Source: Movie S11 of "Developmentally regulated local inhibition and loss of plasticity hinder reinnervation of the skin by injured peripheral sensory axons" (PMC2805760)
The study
The authors cut peripheral axon branches of trigeminal sensory neurons in the head skin of live zebrafish with a femtosecond laser, film what follows, and test how developmental stage and the Nogo Receptor/RhoA pathway affect regrowth.

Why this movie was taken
If it is S11, it is the control for the pathway experiments: neurons express GFP and RFP with no dominant-negative protein, and a branch is cut at 78 hours post-fertilization (hpf). S12 and S13 would be neurons expressing dominant-negative NgR or RhoA. One grey-scale panel shows fluorescently labelled sensory neurons and axons, presumably GFP, by confocal time-lapse. The yellow arrow in the first frame presumably marks the cut site. Axons were generally followed for about 12 h; no clock or scale bar is visible in the frames supplied, and the frame interval is not given.

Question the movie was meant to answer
After the cut, what happens to the severed branches and the remaining axon, and where does any new growth go?

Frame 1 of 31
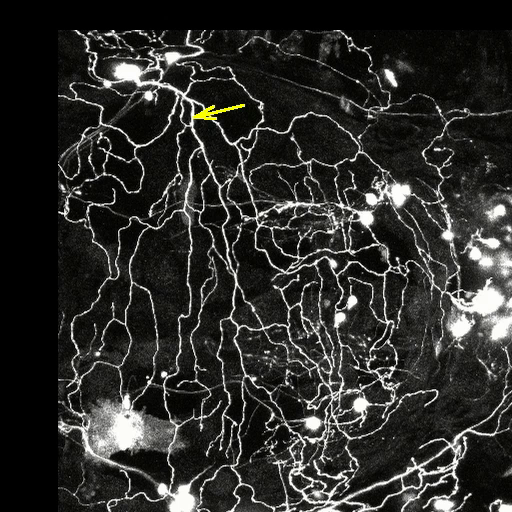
Trigeminal sensory neurons cover the larval head with touch- and pain-sensing endings. Each cell body sits in a ganglion and sends a central axon to the hindbrain and a peripheral axon that branches through the thin epidermis as free endings. Here fluorescent protein, presumably GFP, fills many neurons, so their arbors overlay one another. Some of the bright somata and processes may belong to other or deeper neurons.

The axons divide repeatedly from thick trunks into long, fine branches that spread across most of the skin in view. In earlier work on zebrafish, mutual repulsion between growing trigeminal axons helped to space such arbors; a single frame cannot show that process.

The marked branch leaves a stout trunk near bright cell bodies and supplies a large territory through long descending branches. Cutting it would separate those branches from the soma's supply of survival factors, while the stump stays connected. The experiment asks whether the stump can regrow and whether it re-enters the vacated skin, a capacity that NgR/RhoA signalling may limit.

At this moment the branches beyond the arrow are still continuous and smooth, without beading or gaps. They are therefore either uncut or in the lag that precedes Wallerian degeneration; this frame cannot separate the two.

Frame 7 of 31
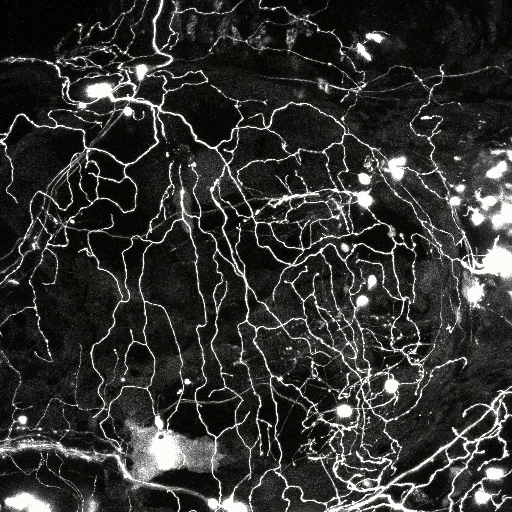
The marked branch has now been severed. Just beyond the trunk near the bright cell bodies, a short segment ends abruptly, and a gap with a few bright specks, probably axon fragments, separates it from the descending branches. Frames 1 to 6 repeat one still in which this stretch is continuous, so they most likely show the arbor before the cut, and the time-lapse itself starts here. The neighbouring branch from the same trunk remains intact, which suggests focal damage.

Most of the detached branches still run long and unbroken through the skin, without widespread beading, so they appear to be in the lag before Wallerian degeneration. In other axons, the severed piece survives until its supply of NMNAT2 runs down and SARM1 activation depletes NAD⁺; this movie does not report those molecules.

The short segment by the trunk has not extended into the gap. It could be a living stump, or, because the arrow lies close to the trunk, a piece that is itself already cut off; a smooth outline cannot tell these apart during the lag. The whole arbor has shifted and changed outline together, which fits movement or remounting of the larva rather than growth.

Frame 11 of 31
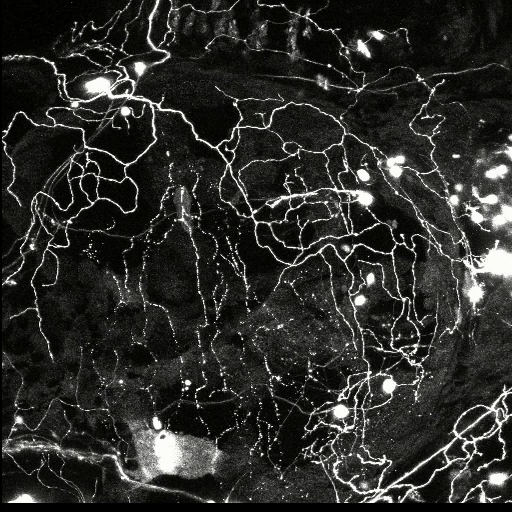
The detached arbor has passed from its lag into Wallerian degeneration. Long branches that were continuous in frame 7 beaded within one frame interval, about half an hour if the run lasted 12 h, then broke into dotted rows over the next few. Fine branches in the lower plexus and side rows broke up first, while the central branches hold together longer. Collapse of so many separate branches in such a short span fits an intrinsic programme better than slow dieback from the cut, and probably involves calcium entry and calpain cutting the cytoskeleton.

The short segment beside the trunk beaded along its length at the same time and largely vanished. It was therefore probably already disconnected, since severed zebrafish trigeminal axons are reported not to show acute dieback at the cut [PMC3780720].

The loss takes in part of the dense lower plexus, much of it continuous with the detached arbor, and also a small loop beside the trunk with no visible link to it, so some additional axon was damaged. Most branches still joined to cell bodies stay smooth.

Fragments are thinning out, probably through phagocytosis; in larval zebrafish skin, keratinocytes engulf such debris [PMC10110399]. Intact branches remodel: one bordering the vacated skin pulls its tip back a little, and a short new process appears below the trunk. None has invaded the vacated skin.

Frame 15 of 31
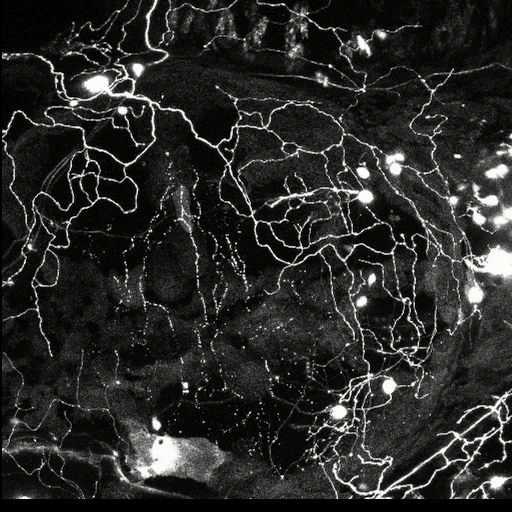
The severed arbor has moved from fragmentation into clearance, while the intact axons continue to remodel without refilling its skin. The lower fragment rows have thinned to scattered dots, and the long central row, which held together longest, has now broken up toward its lower end. Fragments mostly fade in place along the old paths, which fits local engulfment, probably by epidermal cells, better than removal by a few roaming phagocytes; no engulfing cell is identifiable here.

The intact branch that had pulled its tip back beside the vacated area grows again. It put out a side process at frame 13, lost the original tip, and kept the new one as a hook toward the debris that then advanced little. Empty skin alone therefore does not ensure entry; lingering debris or inhibitory signalling through NgR/RhoA might restrain it, though ordinary exploratory turnover could look the same.

The strongest growth is below the cut trunk. The new process met a neighbouring thin axon around frames 12–13, passed it, and lengthened until its tip lay close to the intact branch that separates it from the vacated skin. It emerges beside a small round soma rather than from the severed branch, so I would not call it regeneration of the stump.

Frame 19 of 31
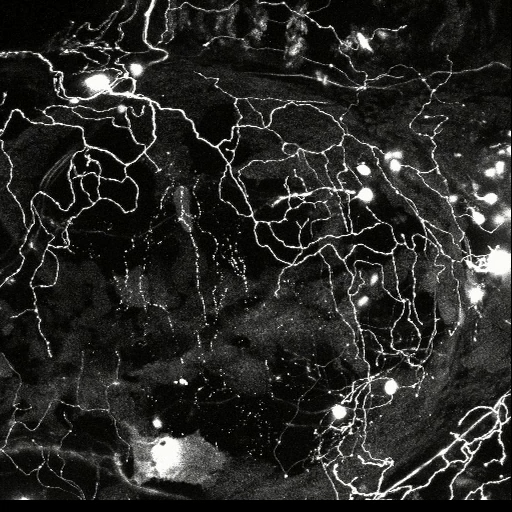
A process below the cut trunk is now growing toward the denervated skin, the first plausible re-entry in this movie. It met the intact neighbouring branch at frame 16, crossed it by frame 17, and ends beside the uppermost debris with a small splayed tip that barely advanced between frames 18 and 19. Its growth cone is probably driven by actin and microtubule assembly. It arises near the small soma below the trunk, not from the severed branch, so sprouting by an uncut axon is likelier than regrowth of the stump, although its parent is not yet clear.

Other axons remodel without filling the gap. The hooked tip bordering the debris has been replaced by a short downward tip, which fits exploratory turnover. Another intact tip lengthened away from the vacated area, and one in innervated skin turned down toward a neighbouring process.

Clearance is slow and uneven: many side fragments have faded, but the central beaded row persists, so engulfment probably lags well behind fragmentation.

On the far side, a soma with a dotted descending process stays bright. It already looked diffuse in frame 7, so this is no sign of a new degeneration.

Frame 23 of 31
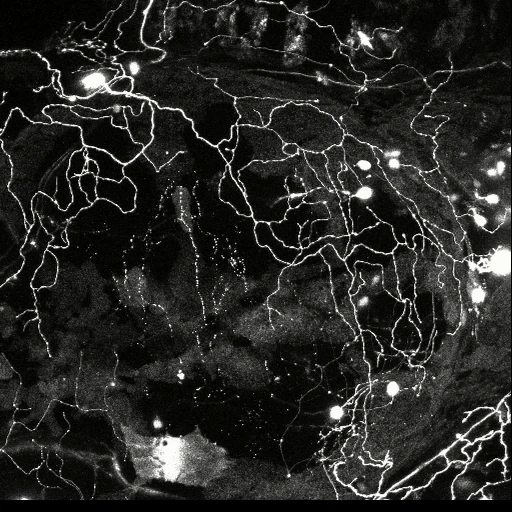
Two growing axons now touch skin that the severed arbor had supplied, in different ways. The process below the cut trunk turned sharply at frames 20–21 beside the uppermost debris, leaving a V-shaped axon. Its new limb runs up through the cut gap, crossing the former track of the severed branch, but it does not follow that track down into the vacated territory. The axon can still grow, so guidance rather than assembly probably limits deeper entry here. A growth cone steers this way when adhesion and actin assembly fail on one side. Inhibitory signalling through NgR/RhoA could do this, as could contact repulsion, attraction to the trunk or local skin structure.

On the opposite border, the intact branch whose tip kept changing has grown steadily downward since frame 21 and forked. By frame 23 it extends among the paths of severed branches and reaches their crossing limbs, where the lower plexus had broken up. This is an early edge invasion rather than mere turnover, and it begins after most of the fragments there have gone; clearance may permit it, but the movie shows only the order.

One group of fragments beside the central row has drawn into a compact cluster, perhaps inside an engulfing cell, while the central beaded row persists. Clearance therefore remains locally uneven.

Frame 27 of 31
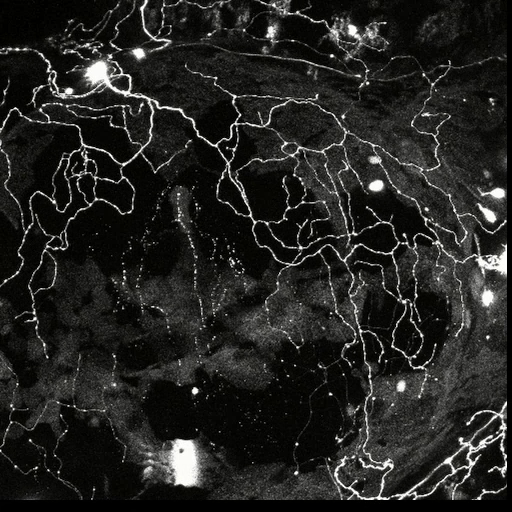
The far-margin branch is now growing through vacated skin, so denervated skin here is not closed to axons. Its fork curled at frame 24 and was then lost, while the main tip lengthened downward and then toward the far side, across the area where severed branches of the lower plexus had run. It had no bright surviving axon close beside it. The central territory is still empty, so entry is local rather than general.

The V-shaped process also lengthened, away from the debris. Its tip reached the intact trunk at frame 26, then had pulled back by frame 27, leaving a small gap. This looks like contact followed by withdrawal, as in the contact repulsion known between these axons, though one brief touch cannot establish the cause. A short branch within innervated skin elongated too, so growth capacity is not what is missing. Local inhibition through NgR/RhoA or residual debris could still keep the centre empty, but neither is measured here.

Clearance has slowed: the central beaded row persists, and the fragment cluster beside it stays compact with a ring of dots around one side. One engulfing cell could hold it, or the fragments may simply mark where two severed branches converged. Several somata and fine lower fibres disappeared together, which fits a focal shift better than cell death or new degeneration.

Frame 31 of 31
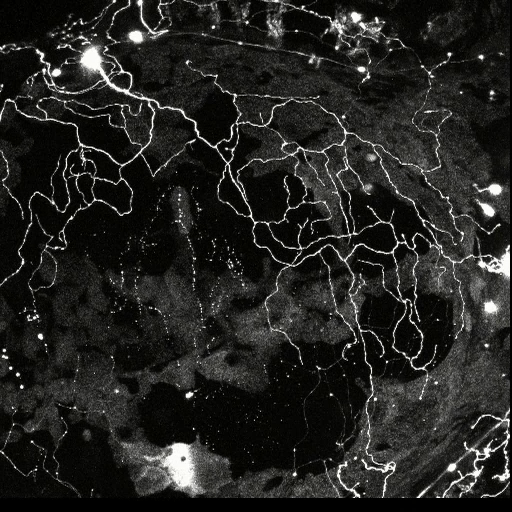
The movie ends with reinnervation only at the edge of the vacated skin. The far-margin branch lengthens further among the paths of the lost lower plexus, while no axon has entered the long central territory. In other work on 78 hpf larvae, regrowing axons avoided their former territory and uninjured neighbours did not sprout into it [PMC3101194]; the empty centre fits that, but the edge growth shows the exclusion is not complete here. NgR/RhoA itself is not tested.

The V-shaped process, whose tip had drawn back from the intact trunk, advances again until it nearly touches it, and a short side twig appears at its tip. With the small soma out of focus, the process can be followed back to a thin, uncut axon running below the trunk. It is therefore a side branch of that axon, not regrowth of the severed stump, although which cell owns the axon remains unknown.

A separate loss begins in previously smooth axon on the near side. Side processes of a descending branch knot and swell, a fainter fibre beyond it is replaced by round specks at frame 30, and at frame 31 the end of the branch itself breaks into bright pieces, while the branch above stays continuous. This looks like local terminal degeneration, perhaps pruning or imaging damage; the abrupt breakage argues against simple retraction. Fainter lower fibres and deep somata dim together, probably from focal drift.

Debris in the side rows thins further, but the central beaded row outlasts the recording.

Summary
Trigeminal sensory neurons send branched peripheral axons through the head skin as free touch- and pain-sensing endings. Each branch depends on material transported from its soma. Times are frame numbers because no clock is shown. Frames 1–6 repeat one pre-cut still, so a run of about 12 h from frame 7 would make each interval roughly 30 min, the spacing used in related work [PMC3101194].

The arbor is continuous in frame 1 and cut near its trunk by frame 7, while its detached branches stay smooth. Beading starts by frame 8, and by frame 11 these branches have fragmented within a short span, as in Wallerian degeneration, whereas axons joined to somata mostly remain whole. Debris then fades in place and unevenly through frame 31.

Surviving axons keep growing. A new process from a thin, uncut axon below the trunk reaches the upper debris by frame 19, turns and crosses the cut gap by frame 23, touches the intact trunk at frame 26, pulls back, and nearly touches it again at frame 31. From frame 21 a far-margin branch grows into skin where severed branches had run. The central vacated skin stays empty, so entry is partial, probably limited by guidance or local inhibition.

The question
The movie answers this partly. The fate of the severed branches is clear: they outlast the cut briefly (frame 7), fragment (frames 8–11) and are only partly cleared by frame 31. The neighbouring branch of the trunk survives. The short piece beyond the trunk fragments with the rest, so it was probably already disconnected, and no regrowth from the cut end is seen.

New growth mostly avoids the vacated centre (frames 19, 23, 31). The far-margin branch does invade the edge, among the paths of the lost lower plexus (frames 21–31). The V-shaped process is a side branch of an uncut axon, but its neuron is unknown, as is that of the far-margin branch, which could even be the injured one. In other 78 hpf work, uninjured neighbours did not sprout into denervated skin [PMC3101194], so this edge growth is a small exception. NgR/RhoA's role is not tested.

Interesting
1. The V-shaped process turns beside debris, heads to the intact trunk, touches it at frame 26 and withdraws by frame 27. Debris or skin cells might repel it at the turn, or the trunk attract it and then repel it on contact. The turn and the withdrawal are certain, the causes unknown. Test: label single neurons, delay fragmentation with WldS, or remove the trunk, and compare turning.

2. The far-margin branch enters vacated skin after most debris there has faded, while the centre, where the beaded row outlasts side rows (frames 11–31), stays empty. Clearance may permit entry, or the branch may simply be nearest. The order is clear; the link is a guess, and reported on-time regrowth when WldS delays degeneration [PMC3780720] argues against a simple rule. Test: label epidermal phagosomes, block engulfment, and compare entry.

3. An apparently uninjured near-side branch breaks at its end at frame 31, one frame after a fainter fibre beyond it turns to round specks, while its proximal part stays whole. This could be local pruning, delayed injury or phototoxicity. I am moderately sure the axon broke, since focus also drifted. Test: film uncut larvae at several light doses with a calcium reporter.

